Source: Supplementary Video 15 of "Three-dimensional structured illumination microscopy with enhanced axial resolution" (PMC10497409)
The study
The authors develop ways to sharpen three-dimensional structured illumination microscopy (3D SIM) along the depth (z) axis, and try them on bacteria and on fixed and living cells.

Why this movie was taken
It is a live test on the microtubule network of a Jurkat T cell (E6-1 line) placed on a coverslip coated with anti-CD3 antibody, which activates the cell and makes it spread, a model of early immune synapse formation. Microtubules carry EMTB 3× GFP and appear white/grey. The red and yellow spheres are not fluorescence: the authors placed them by hand to follow two microtubule filaments. Low-light 3D SIM volumes were denoised in two deep learning steps, then given equal resolution in all directions by a further network. Top panel: lateral perspective view. Bottom panel: axial yz view; z is perpendicular to the coverslip. There are 100 time points, 12.8 s apart, with the clock printed in seconds (0 to 1267.2 s). Scale bars 2 µm.

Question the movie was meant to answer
How do the shape and position of individual microtubules, including the two marked ones, change over time in an activated T cell?

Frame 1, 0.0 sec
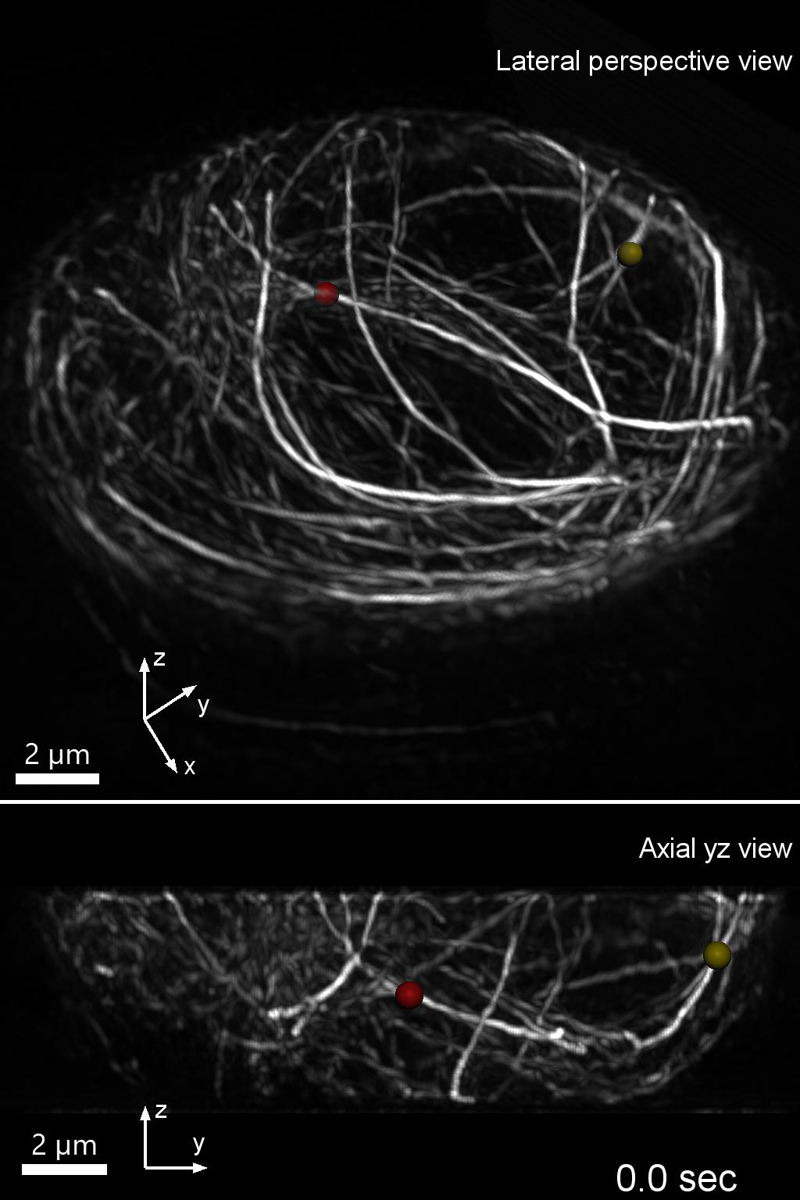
This is a Jurkat T cell whose receptors meet immobilised anti-CD3, which stands in for an antigen-presenting cell. In T cells generally, CD3 engagement drives actin-based spreading, while dynein pulls on microtubules and draws the centrosome toward the contact, aiming secretion at it (PMC7817182). Microtubules grow and shrink mostly at their plus ends, and they also bend and slide under motor and actin-flow forces. EMTB-GFP binds along the lattice, so it shows whole filaments but not their polarity. The movie asks how individual filaments, two of them marked, change shape and position in three dimensions.

At the start, the cell holds a basket of microtubules. Many follow the cortex in long arcs, as stiff polymers do when confined by a rounded membrane, while others cross the interior at steep angles. The basket narrows toward the coverslip in the axial view, so the cell is probably not yet flattened, although its top lies outside the volume. The brightest strands are probably bundles, and several meet at one junction beside the red marker. That junction is not the centrosome: the authors' companion movie of this cell (Supplementary Video 14) marks the organising centre in the dense fan about 3 µm beyond it, high above the contact. The sparse central region is probably nucleus. One marked filament runs obliquely through the interior; the other climbs the cell's side. A single frame cannot show whether they are moving.

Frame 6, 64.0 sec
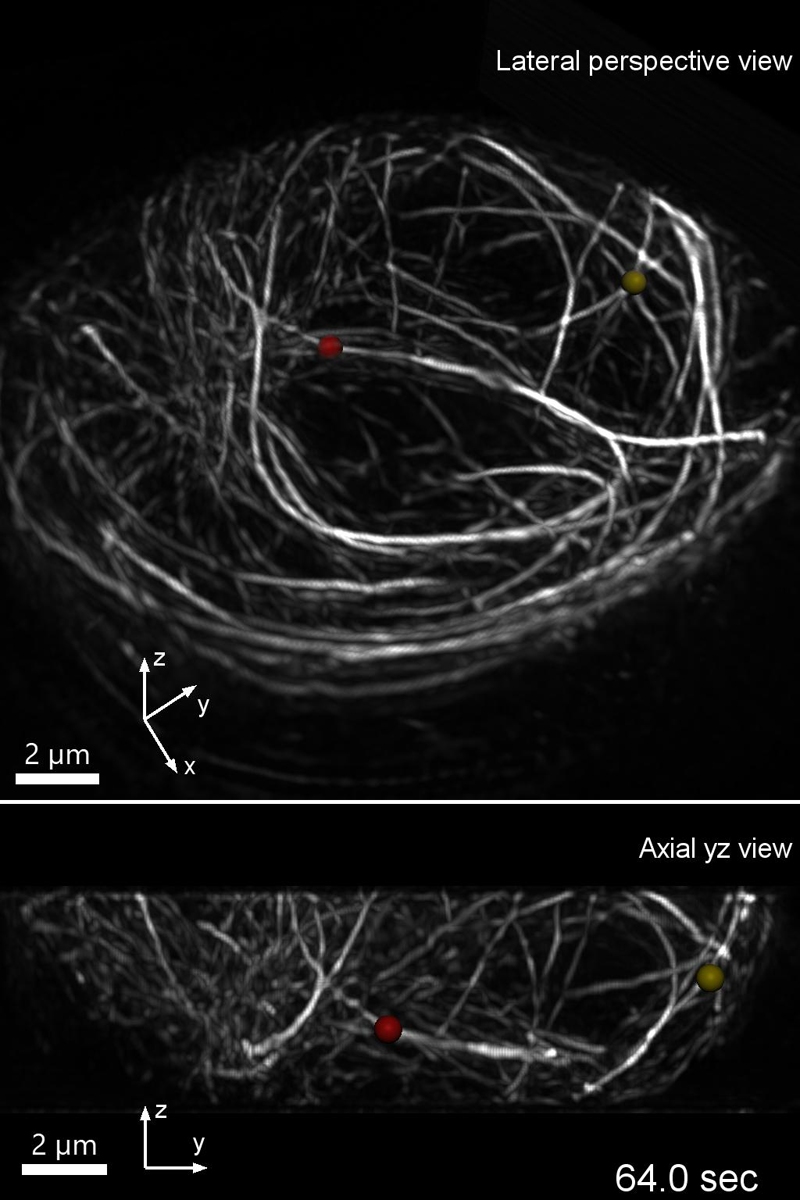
The activated T cell is settling and flattening onto the anti-CD3 surface, and its microtubule basket is deforming with it. The organising centre leads: in the authors' companion view of this cell it sinks about 1.7 µm. The axial view here shows the filament with the red marker descending about 0.8 µm and its bright stretch tilting closer to parallel with the coverslip; the yellow-marked position drops about 0.5 µm. The peripheral arcs spread outward as the footprint widens. These displacements are unequal, so z drift alone cannot explain them. Actin-driven spreading and dynein pulling are both plausible forces, but neither is labelled.

Individual filaments also remodel. A long strand crossing the interior thins from about 38 s and is largely lost by 64 s, probably through depolymerisation, though severing is possible. A curved remnant persists near the far end of the red-marked bundle, lifted away from the thick arc. Meanwhile, a kinked filament's lower part comes to lie along the red-marked bundle, perhaps zippering through a crosslinker or motor, although projection overlap could mimic this. The point where the bundle's far end meets the thick arc persists and moves less.

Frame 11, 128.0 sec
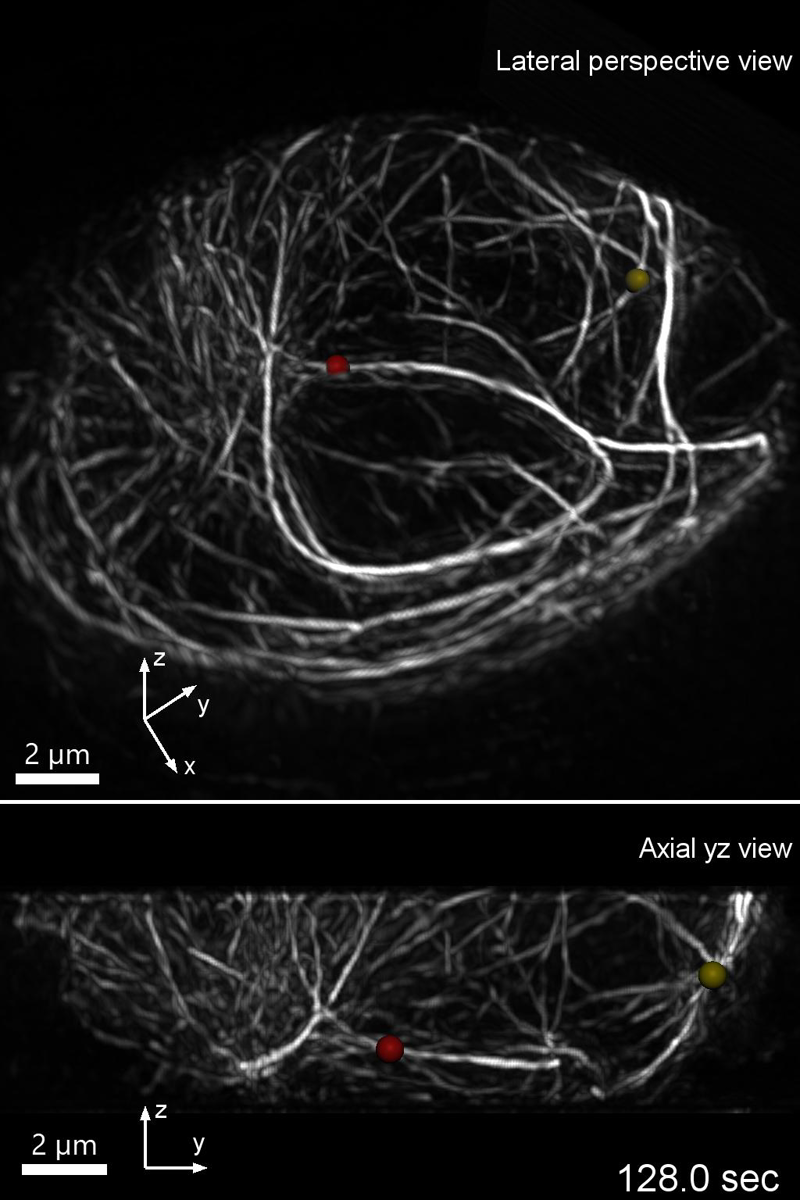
The T cell keeps bringing its microtubules down toward the anti-CD3 contact, but unevenly. The red-marked bundle sinks about another 0.5 µm and now lies nearly parallel to the coverslip, and the organising centre marked in the companion view sinks roughly 0.7 µm, as expected if it is being drawn toward the synapse; the yellow-marked position ends at almost its starting height. The outer arcs do not advance further, so the basket is now settling internally rather than widening. The thick inner loop moves toward these arcs, leaving a larger sparse space inside it.

Along the cell's side, separate strands shift inward and coalesce into one thick bundle by about 102 s. Crosslinking or sliding by motors could gather them, although overlap in projection may contribute. The curved remnant bends into a hook at about 90–102 s, then opens into a kinked, oblique segment. This probably reflects buckling under motor or actin-flow forces, with possible end shortening. The steep filament's contact with the red-marked bundle becomes less distinct, weakening my zippering interpretation.

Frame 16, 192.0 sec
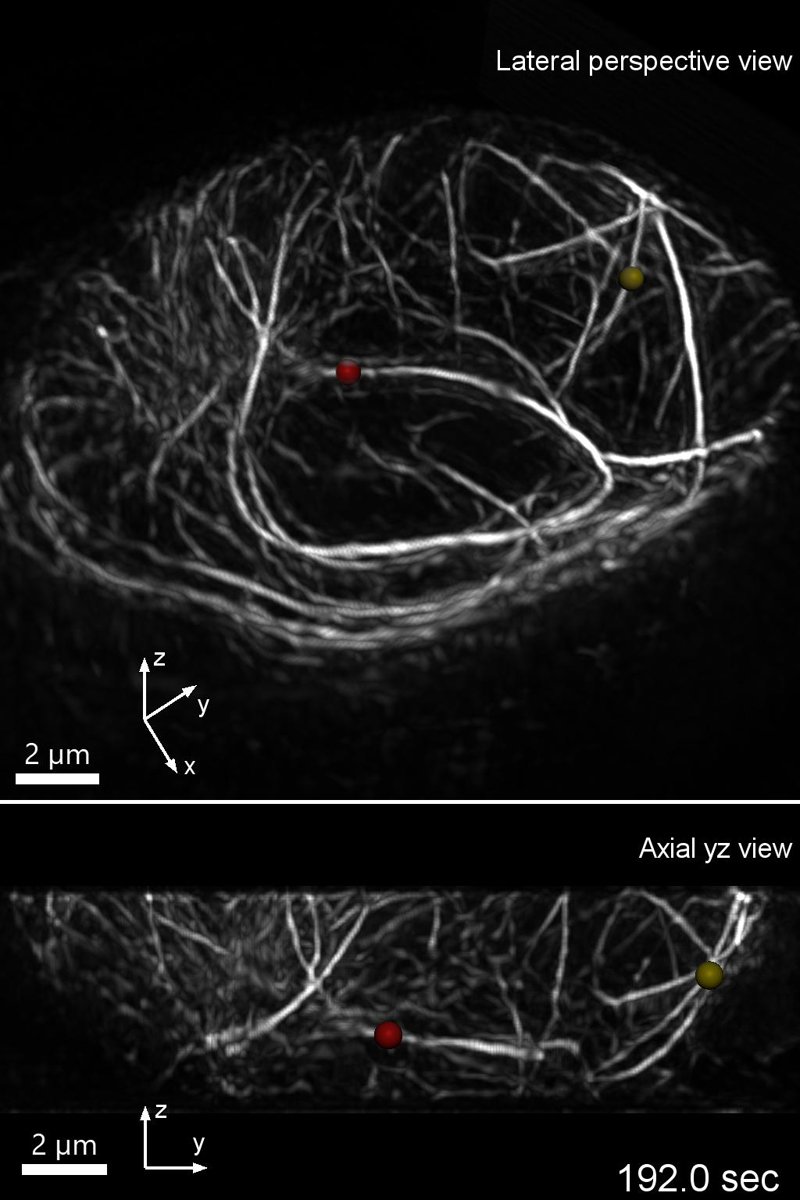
The T cell's microtubule basket stops descending and partly recoils. The organising centre, followed in the companion view of this cell, rises about 1.7 µm, undoing most of its earlier approach. The junction beside the red marker rises about 0.7 µm and the red-marked bundle about 0.35 µm, while the yellow-marked position barely changes, so uniform stage drift is not enough to explain this. The outer arcs also draw inward, mostly after about 154 s. The earlier settling was therefore not a one-way approach; the edge may be retracting as the balance of motor and actin forces shifts.

Along the cell's side, the thick bundle loses its hooked top and straightens as its lower part swings outward, consistent with release of bending strain. By 179 s a bright oblique strand meets its upper end, through growth or reorientation. The inner loop opens into two parallel strands, confirming that it is a bundle.

Inside the loop, the long thin strand fades, while the kinked remnant lengthens and straightens, so I no longer favour its continued shortening. The fine fan near the junction thins, though dim filaments could be lost to bleaching or denoising.

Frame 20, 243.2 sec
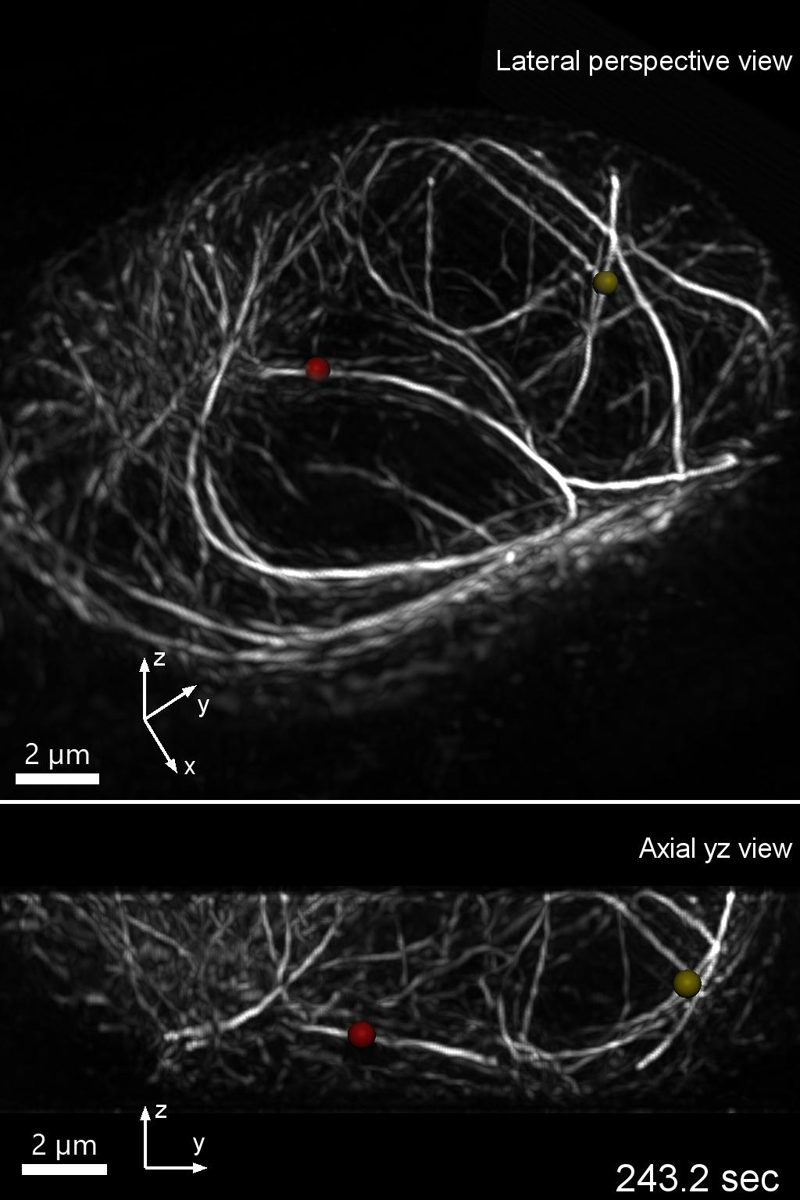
The T cell now remodels single filaments while its marked bundles hold their height. The clearest case is a hooked microtubule in the upper interior: its bend sinks about 1.2 µm toward the contact, mostly within the first 25 s, and opens into a broad arc. Growth could feed such a bend until it reaches the cortex, or dynein could reel it down. The red-marked bundle ends at the same height, so whole-network settling does not explain this.

Near the yellow marker, which drops only about 0.2 µm, two diverging strands draw into a single line, suggesting zippering, though projection overlap remains possible. The strand crossing the side bundle brightens and bends at its far end, probably gaining filaments and pressing against the membrane.

Both markers step sideways together by about 0.5 µm around 218–230 s; this could be cell movement or stage drift. The remnant inside the loop keeps extending, while the outer arcs compact beside the inner loop.

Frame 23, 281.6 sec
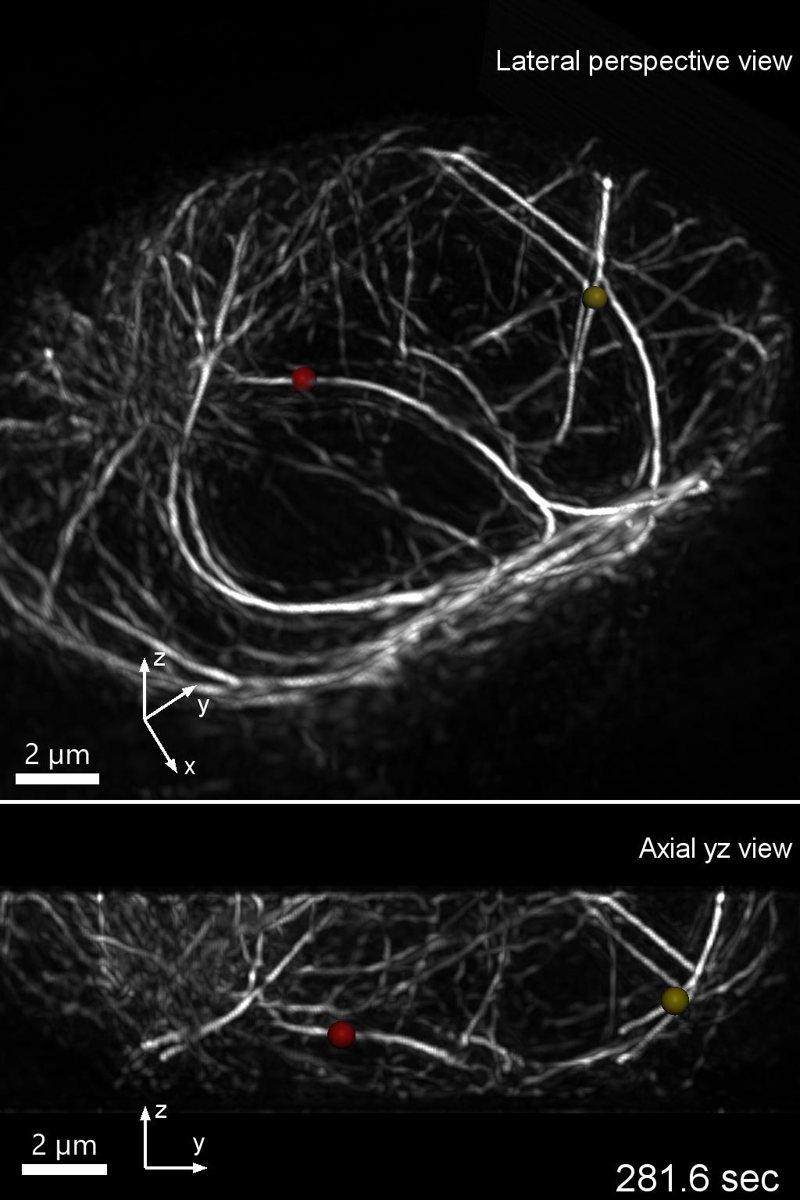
The T cell's microtubule basket shifts and spreads again, reversing the recoil seen earlier. Both marked bundles move the same way along the contact, which could be cell movement or stage drift, but the inner loop and outer arcs travel farther than the red-marked bundle and widen the space between them. That difference points to real deformation, probably renewed edge spreading or outward push by bent microtubules. The red-marked bundle keeps its height while the yellow-marked position drops about 0.4 µm.

Below the yellow marker, two strands become distinct and their lower ends separate, so the earlier zippering was either reversible or only projection overlap. The far strand crossing the side bundle fades steadily, undoing its brightening, probably by filament loss or unbundling. The broad upper arc also loses its upper limb, through depolymerisation or by leaving the imaged volume, while its lower part remains as a kinked strand. Inside the loop, the remnant now spans most of the gap toward the junction, consistent with continued growth or alignment of several filaments.

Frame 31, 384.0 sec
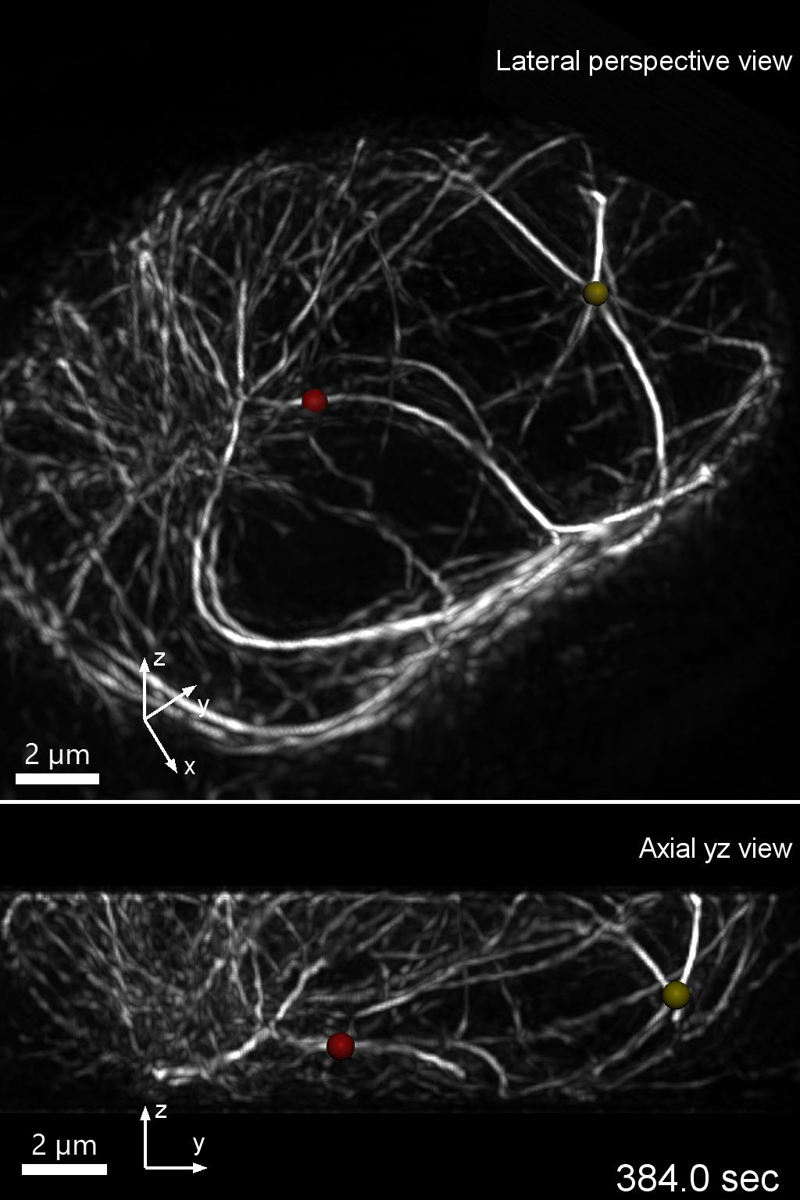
The T cell resumes drawing its microtubules toward the anti-CD3 contact, this time led by the organising centre and the junction rather than the marked filaments. The centre, marked in the companion view of this cell, sinks about 1.2 µm. The junction sinks about 0.85 µm, mostly after 320 s, against roughly 0.3 µm for the red-marked bundle and almost no net change at the yellow marker. This tilting fits a local pull, such as cortical dynein, better than z drift. A fan of fine filaments converges more clearly beyond the junction, on the organising-centre side, which still lies about 3 µm from the junction itself.

Inside the loop, the long strand breaks into separated pieces around 333–346 s, yet a continuous, bent strand spans the gap again by 371 s. Regrowth or a neighbouring filament moving in could explain this, so I cannot assume it is the same microtubule.

Above the yellow marker, two parallel strands merge into one, probably by bundling; below it, the distinct lower strand gives way to thin, splayed filaments after 346 s. Beside the red-marked bundle, another strand bows outward while its lower end stays close, suggesting compression or partial unbundling.

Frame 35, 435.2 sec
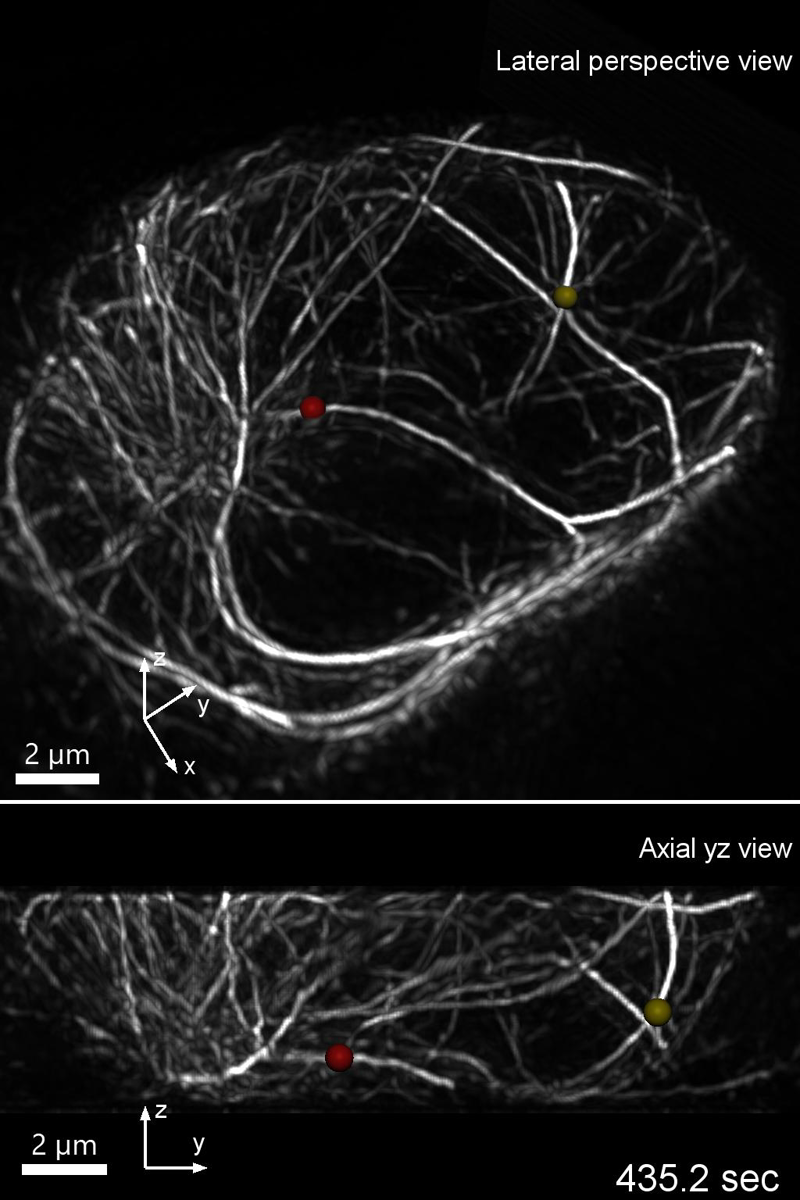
The T cell continues to lower its microtubules toward the anti-CD3 contact, and the yellow-marked side now takes part. The yellow-marked position drops about 0.4 µm, against roughly 0.3 µm for the red marker. Z drift could explain the shared part, but the yellow marker also moves about 0.45 µm toward the red one, which hardly shifts along y. Below it, the filament changes from a smooth arc to a sharp bend by 435 s, consistent with compression against the cortex, probably as motors or cortical flow push it inward. A long, bright strand appears near the volume's upper limit from 410 s, more likely descending into view than newly assembled.

The red-marked bundle loses its arch and straightens, while the strand bowed beside it fades and detaches at its lower end, supporting unbundling. The inner loop moves closer to the outer arcs. Inside it, the thin strand breaks up again around 410 s, but a straighter filament spans the gap by 435 s, so identity remains uncertain.

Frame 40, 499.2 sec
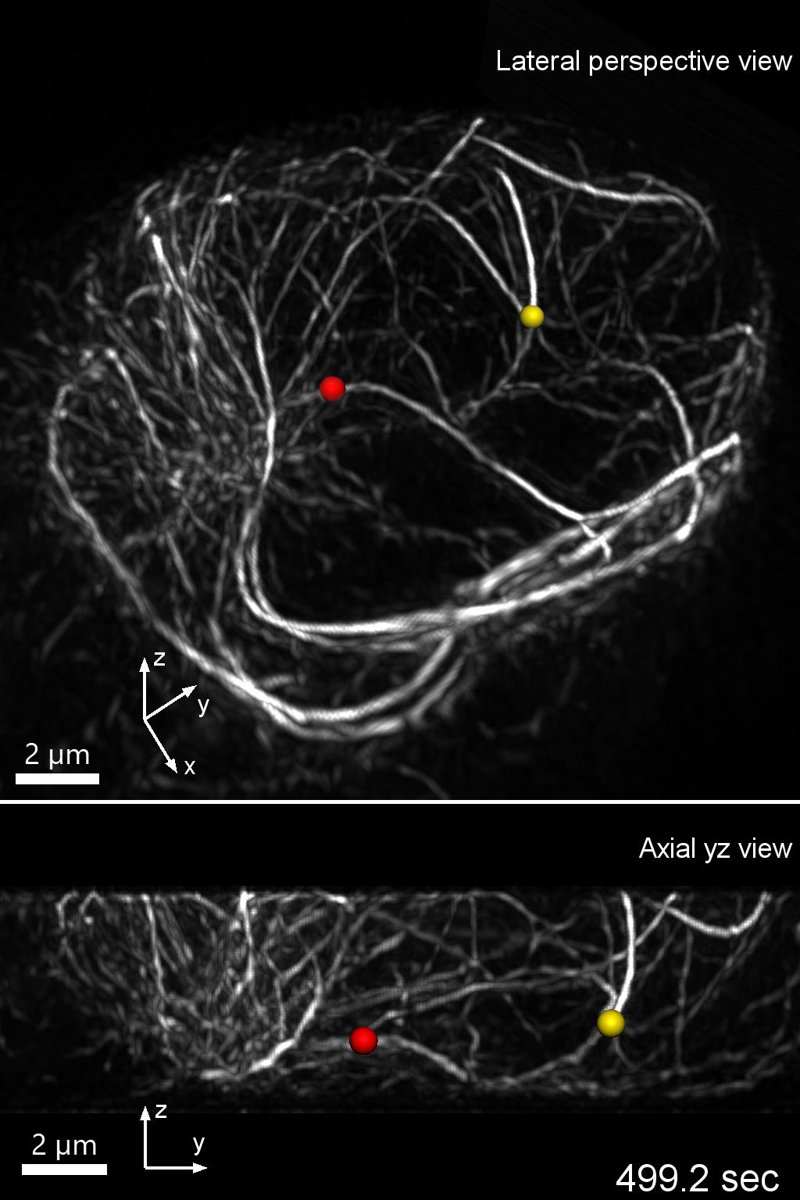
The T cell's microtubule basket contracts along the contact, and its bundles buckle. The peripheral arc on the junction side retreats about 1 µm while the opposite margin barely moves, and the marked positions come about 1.7 µm closer along y. In the companion view the organising centre shifts about 1.5 µm toward the yellow-marked filament as that filament moves about 1.1 µm inward, so the two approach together; the centre also rises about 1.2 µm, a second rebound from the contact. The red marker rises roughly 0.4 µm as the yellow sinks 0.25 µm, so drift cannot explain this. Edge retraction, perhaps by actomyosin, probably compresses the stiff filaments.

The outer bundle shows this best: after about 474 s its smooth arc folds into an S, its strands separate and the inner loop pulls clear of the outer arcs, suggesting lost crosslinks. The straight strand near the volume's upper limit also sags into a curve, which fits continued descent of the roof plus compression.

Below the yellow marker, the bright link to the sharp bend fades from about 474 s, leaving a separate curved piece. Depolymerisation, severing or unbundling could do this. The strand above straightens instead, perhaps as strain is released. Inside the loop, thin filaments fragment again.

